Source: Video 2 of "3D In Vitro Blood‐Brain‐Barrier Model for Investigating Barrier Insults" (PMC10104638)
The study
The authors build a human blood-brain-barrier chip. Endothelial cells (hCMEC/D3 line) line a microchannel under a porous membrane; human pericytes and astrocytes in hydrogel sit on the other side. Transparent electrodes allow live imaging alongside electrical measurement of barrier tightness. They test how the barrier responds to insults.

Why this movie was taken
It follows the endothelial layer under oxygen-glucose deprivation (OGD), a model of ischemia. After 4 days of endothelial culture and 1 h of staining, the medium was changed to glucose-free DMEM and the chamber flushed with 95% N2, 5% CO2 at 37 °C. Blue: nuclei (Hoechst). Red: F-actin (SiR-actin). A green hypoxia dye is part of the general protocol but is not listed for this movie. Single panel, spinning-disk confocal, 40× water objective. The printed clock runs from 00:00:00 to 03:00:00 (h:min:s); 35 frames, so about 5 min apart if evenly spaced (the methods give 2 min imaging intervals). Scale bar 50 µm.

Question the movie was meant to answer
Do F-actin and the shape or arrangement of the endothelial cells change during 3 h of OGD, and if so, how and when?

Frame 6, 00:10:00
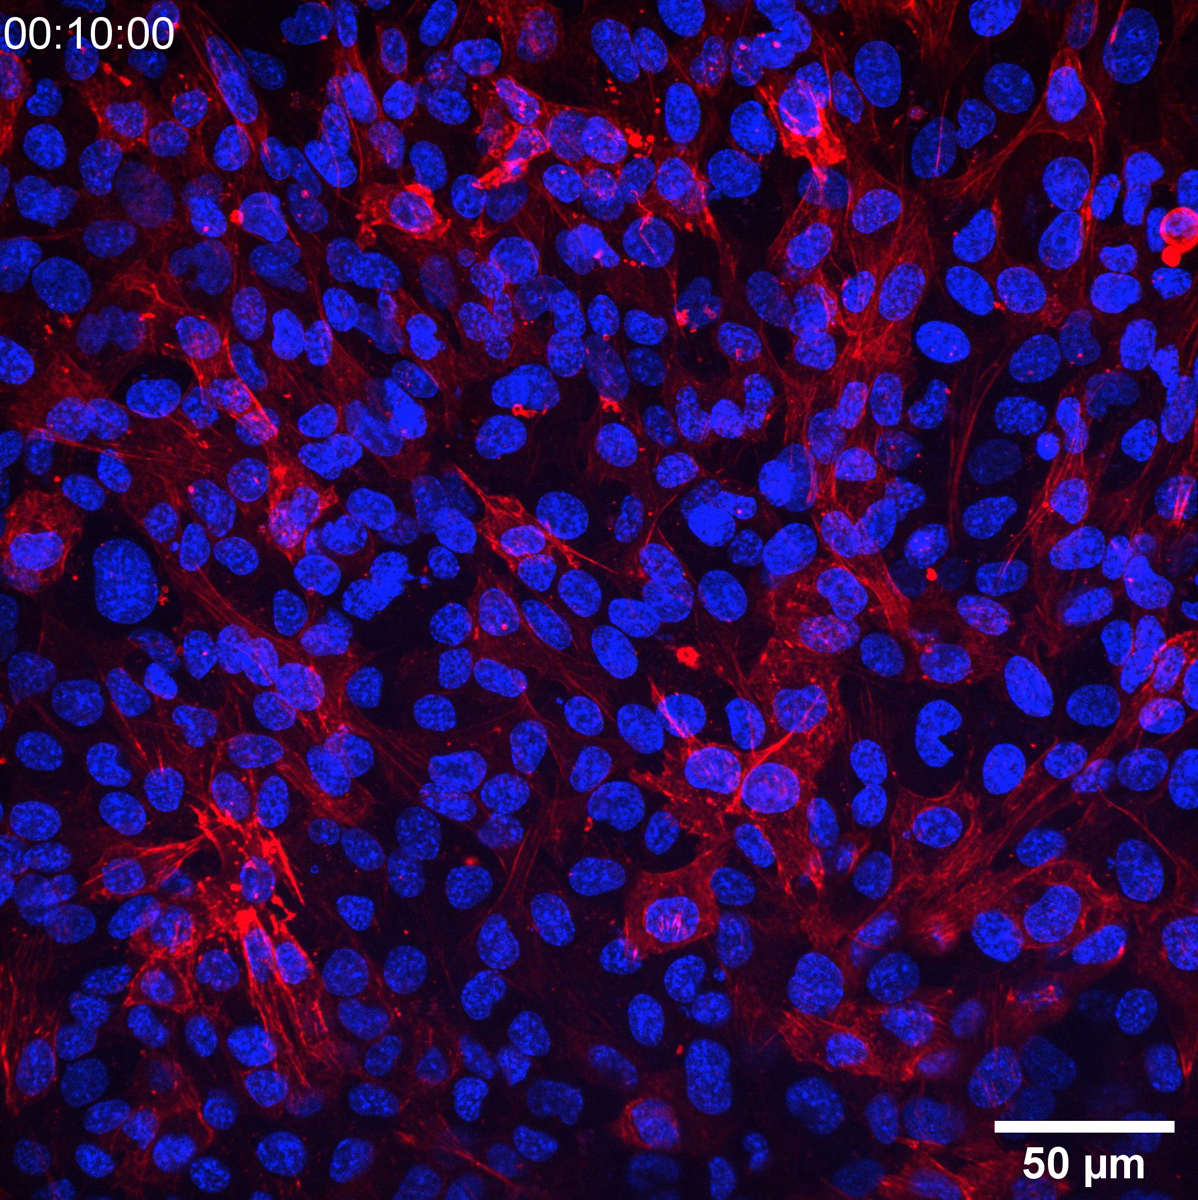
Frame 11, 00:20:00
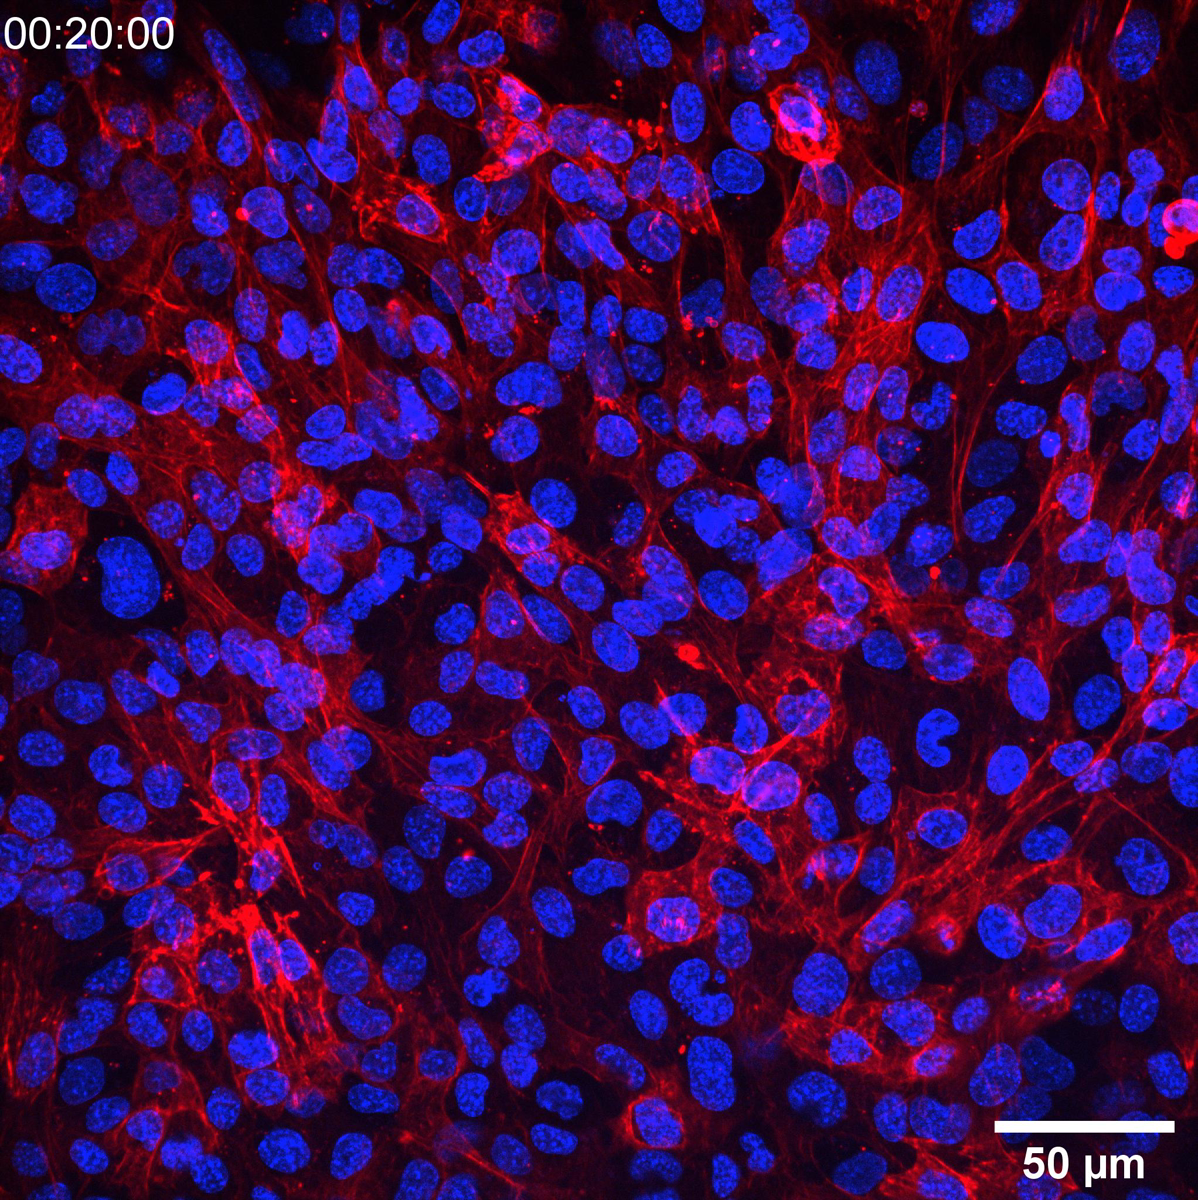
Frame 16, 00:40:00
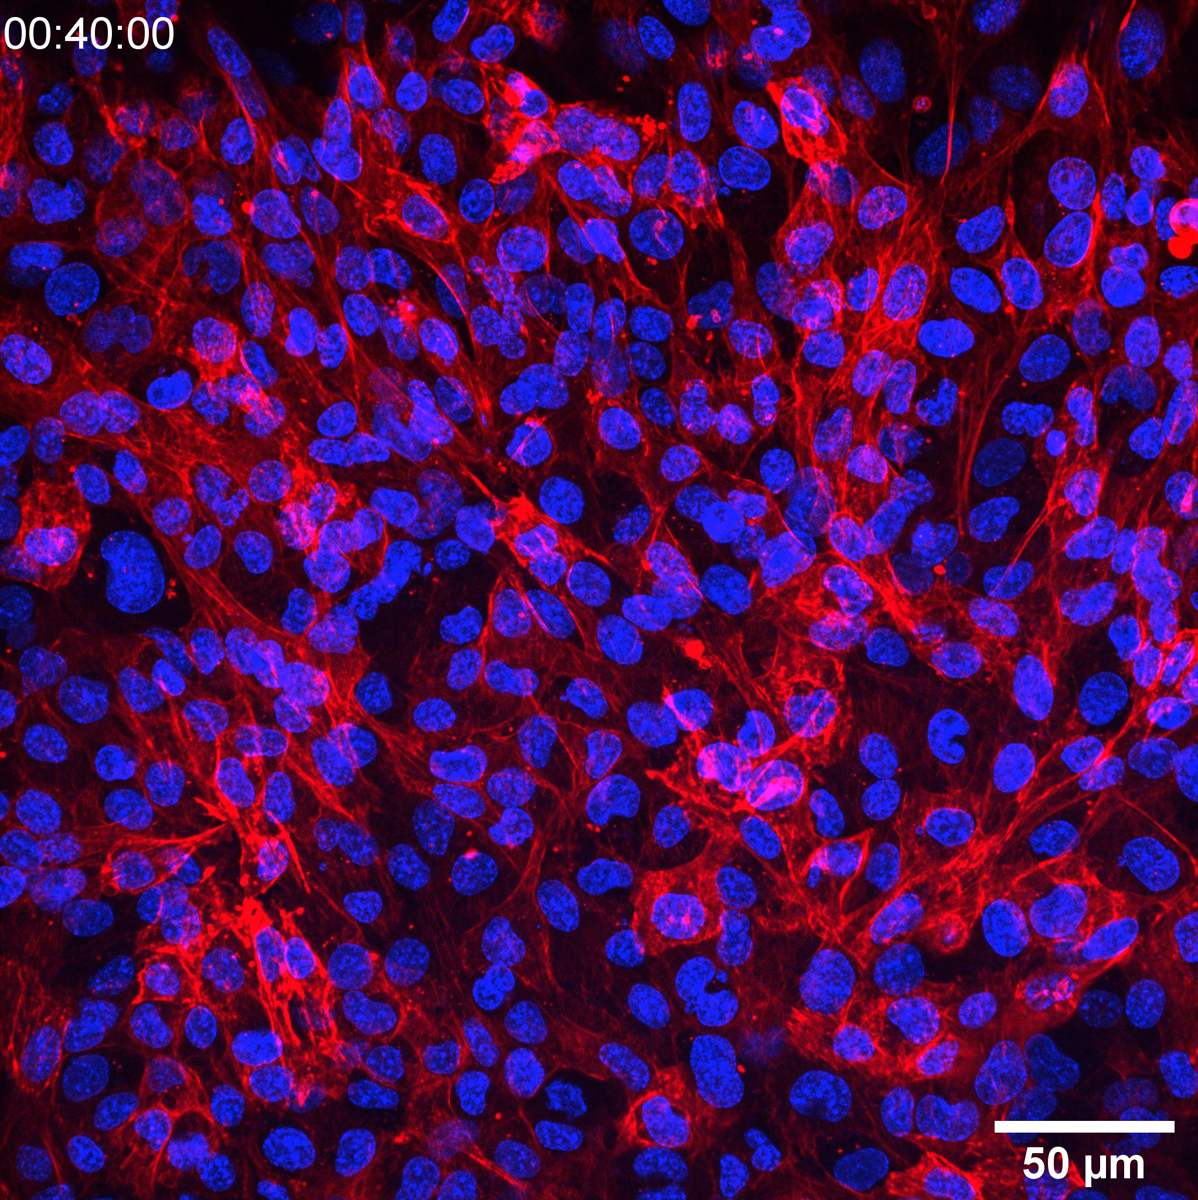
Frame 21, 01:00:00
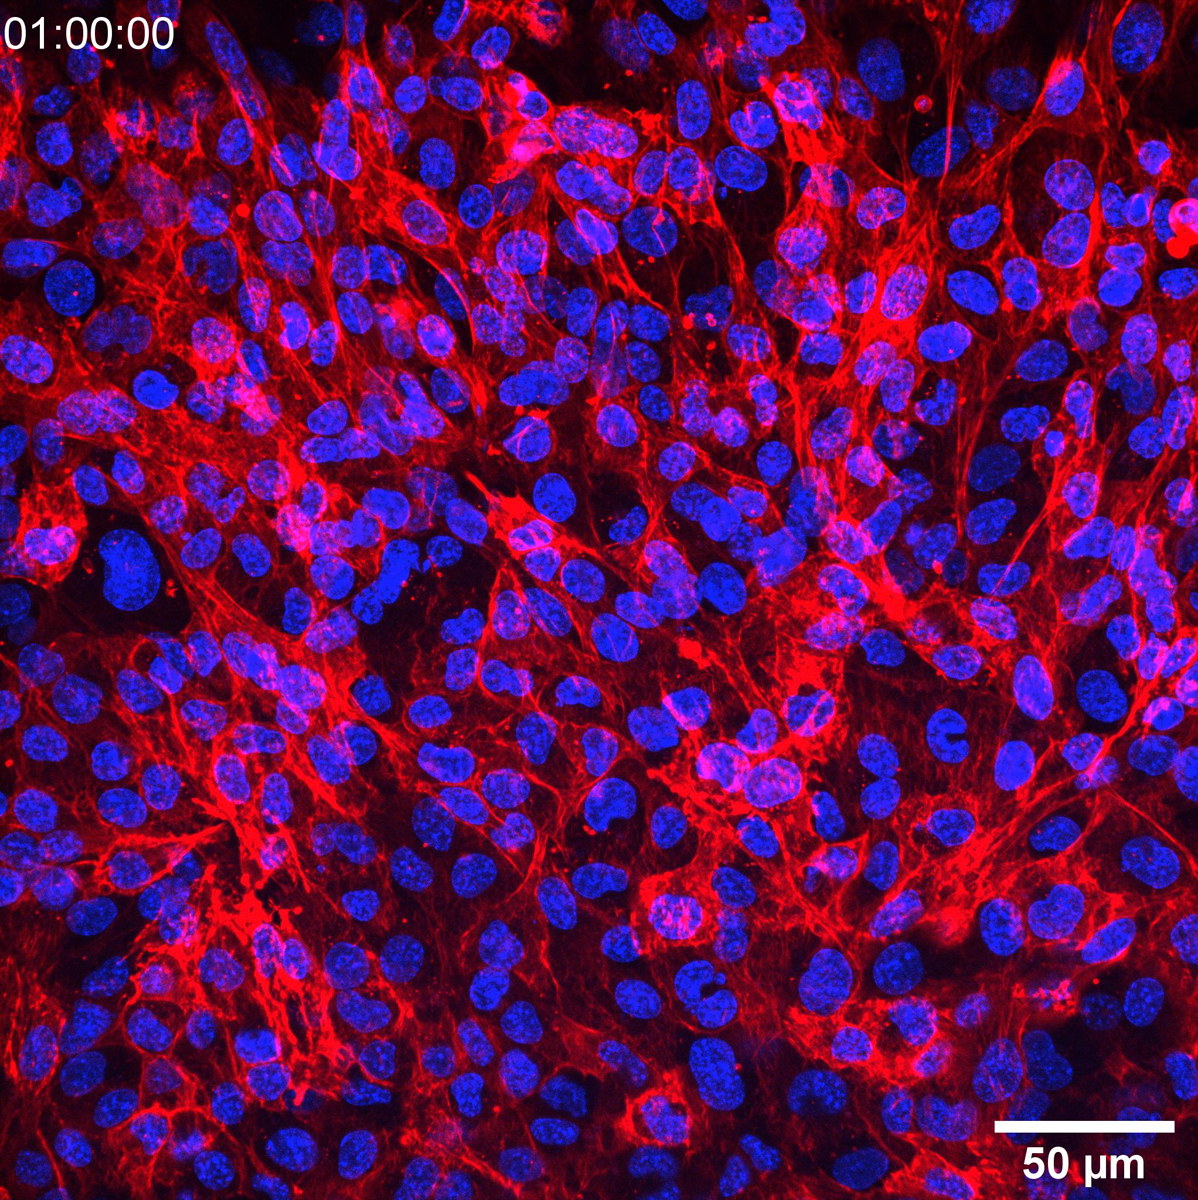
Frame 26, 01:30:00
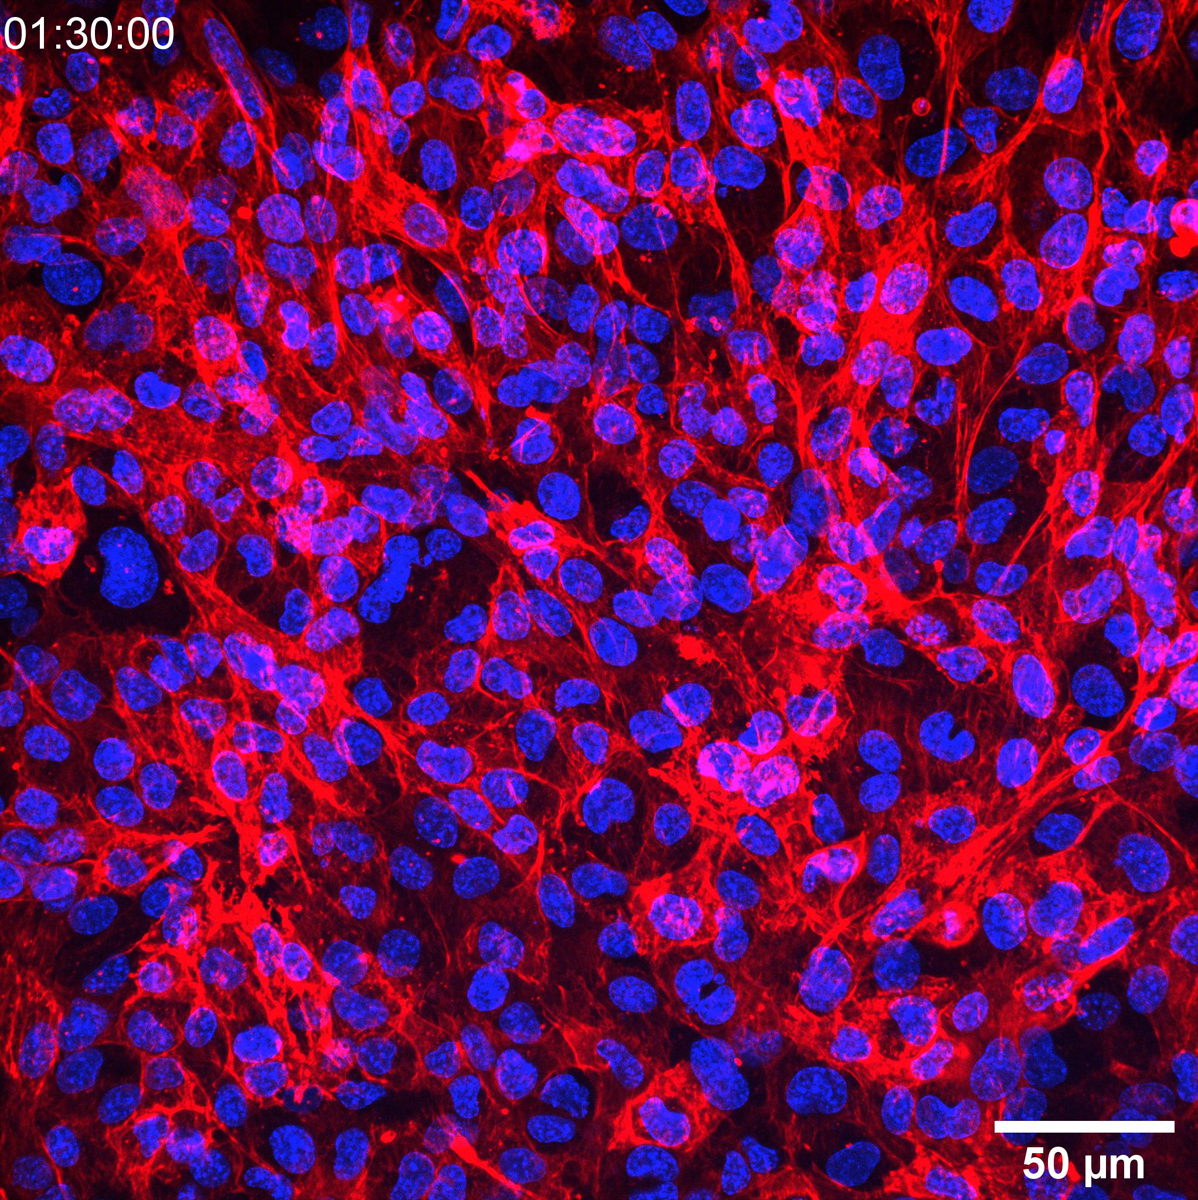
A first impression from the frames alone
One endothelial cell holds a single chromosome plate for almost the whole of OGD. Seen: chromatin is condensed at 00:02 and forms a plate by 00:08. Each time the cell is in focus (01:30, 02:10, 03:00) it is still one mass inside a round actin cortex, with no separation. Notes: in the study's separate 1 h OGD recording, one cell separates its chromosomes about half an hour after alignment. Established: oxygen deprivation arrests metaphase in worm and fly embryo cells through an energy-dependent checkpoint hold. Inference: the cell keeps enough energy for its rounded cortex but does not start anaphase. Nuclear or actin dye toxicity, light damage or an abnormal chromosome set could also do this, and it is a single cell.

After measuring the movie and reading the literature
One dividing cell stalls for three hours
In a human brain-vessel cell layer starved of oxygen and sugar, one cell (the only clear dividing cell in that movie) lines up its chromosomes and has still not separated them almost three hours later, but there is no untreated control, so the cause is unknown.

There is no stained normoxic movie, no separate hypoxia or glucose arm and no spindle, energy or viability readout, so the cause of this finding cannot be tested here. What can be tested is whether the event is real, and it is, for 1 of 1 clearly mitotic cells in Video S2.

A cell entering mitosis normally aligns its chromosomes and separates them within about an hour. Here the chromatin is irregular and condensed at 2 min, forms an edge-on bar by 8 min and is still a single bar at 180 min, inside a rounded actin outline. I followed it in all 35 frames. It dims when focus drifts, but no sister mass appears. In focus it stays 8-9 µm long and 3-5 µm wide. The hold is at least 172 min.

The comparison the first reader drew is weaker than it looked. Video S1 is also OGD. There, 1 of 3 early mitotic cells separates its chromosomes at 40 min; 2 of 3 do not by 56 min, one of them cut by the image edge. A fourth enters mitosis and aligns at 48-56 min. The last S1 frame is a copy of the one before. So early OGD neither blocks mitotic entry nor always blocks anaphase.

The rest of the S2 layer also runs down. Nuclear displacement falls from about 2 µm per 8 min to 0.6 µm by 16-24 min and then 0.36-0.5 µm; S1 keeps moving more. Late in S2 the plate is about as static as the nucleus beside it. I therefore favour general run-down, plausibly energy depletion, at about 0.4. Several measurements cut against it: nuclei still moved above the measurement floor at 40-80 min, when the plate was already overdue; S1 also slows at the start; and the plate still tilts between 90 and 140 min. A checkpoint hold, light or dye stress and an abnormal cell all remain open. A speckled nucleus may be in prophase but its texture does not prove it.

The source paper, in the text and in Figures 4, 5 and S12, does not mention mitosis. The nearest paper opened describes prophase and metaphase arrest in worm embryos in anoxia. Human NHIK 3025 cells in extreme hypoxia instead complete mitosis. What is left as new is one human endothelial cell under combined deprivation. The deciding experiment is timing many mitoses in stained normoxia, hypoxia alone, glucose removal alone and OGD, with reoxygenation.

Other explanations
1. Regulated, checkpoint-type metaphase arrest from OGD. For: worm and fly embryo precedent; the hold starts before the layer is nearly still. Against: n = 1, no checkpoint readout; human NHIK 3025 cells pass mitosis in extreme hypoxia, though glucose was not reported removed in the passages read. ~0.2.
2. Dye or light damage: Hoechst (2 drops/mL) and 1 µM SiR-actin, 2 min imaging. For: DNA damage can hold metaphase (abstract only, PMC12713330); no unexposed control. Against: 1 S1 cell divides with the same dyes and 2 min frames. ~0.22.
3. Abnormal cell (immortalised line, chromosome or attachment error). For: a large S1 cell also keeps a bent plate. Against: nothing specific here. ~0.12.
4. Dying cell. For: chromatin smooth and compact at 170-180 min, a compact shrunken-looking nucleus elsewhere. Against: no fragmentation or blebbing of the target; those frames are saturated. ~0.05.
5. Focus artefact, swap or missed anaphase. Against: seen in every frame, no sister mass. ~0.01.

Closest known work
Nearest: PMC1343549 (opened): C. elegans blastomeres in anoxia arrest in interphase, prophase and metaphase; SAN-1 required for brief anoxia; cites metaphase arrest and Mps1 in flies. Same: metaphase hold without oxygen. Differs: tolerant embryo, many cells, genetic test, reversible. What is left as new: one human brain endothelial cell under combined oxygen and glucose loss.
PMC2011554 (opened): human NHIK 3025 in extreme hypoxia; G2 and mitotic cells continue into G1 without much delay; M ~1 h. Same: human cells, 3 h. Differs: opposite outcome.
PMC2010604 (search abstract only): 3 h extreme hypoxia, only minor inhibition in G2 and mitosis.
PMC3694102 (opened): azide plus 2-deoxyglucose compacts HeLa interphase and metaphase chromatin in 10 min; anaphase timing not in the passages read.
PMC4635527 (opened): oxygen and nutrient deprivation compacts HL-1 chromatin with ATP loss; no mitotic timing in the passages read.
PMC12713330 (search abstract only): damaged DNA holds cells at metaphase.

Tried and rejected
Swap or loss of the cell during blur: rejected. Missed anaphase: rejected at the sampled times. S1 as proof of abnormal delay: rejected, S1 is also OGD and 2 of 3 early mitotic cells there did not divide by 56 min. Layer freezing as a complete explanation: weakened, because nuclei still moved at 40-80 min. Chromatin amount as a test of one versus two chromosome sets: unusable, focus and saturation dominate. Bright-compact search: poor sensitivity, target in 3 frames only. Speckled nucleus as prophase: not decisive. Extra bright bodies in S1 as stalled mitoses: ambiguous, not counted. Even 5 min spacing: wrong, the clock steps 2, 4, 8 then 10 min.

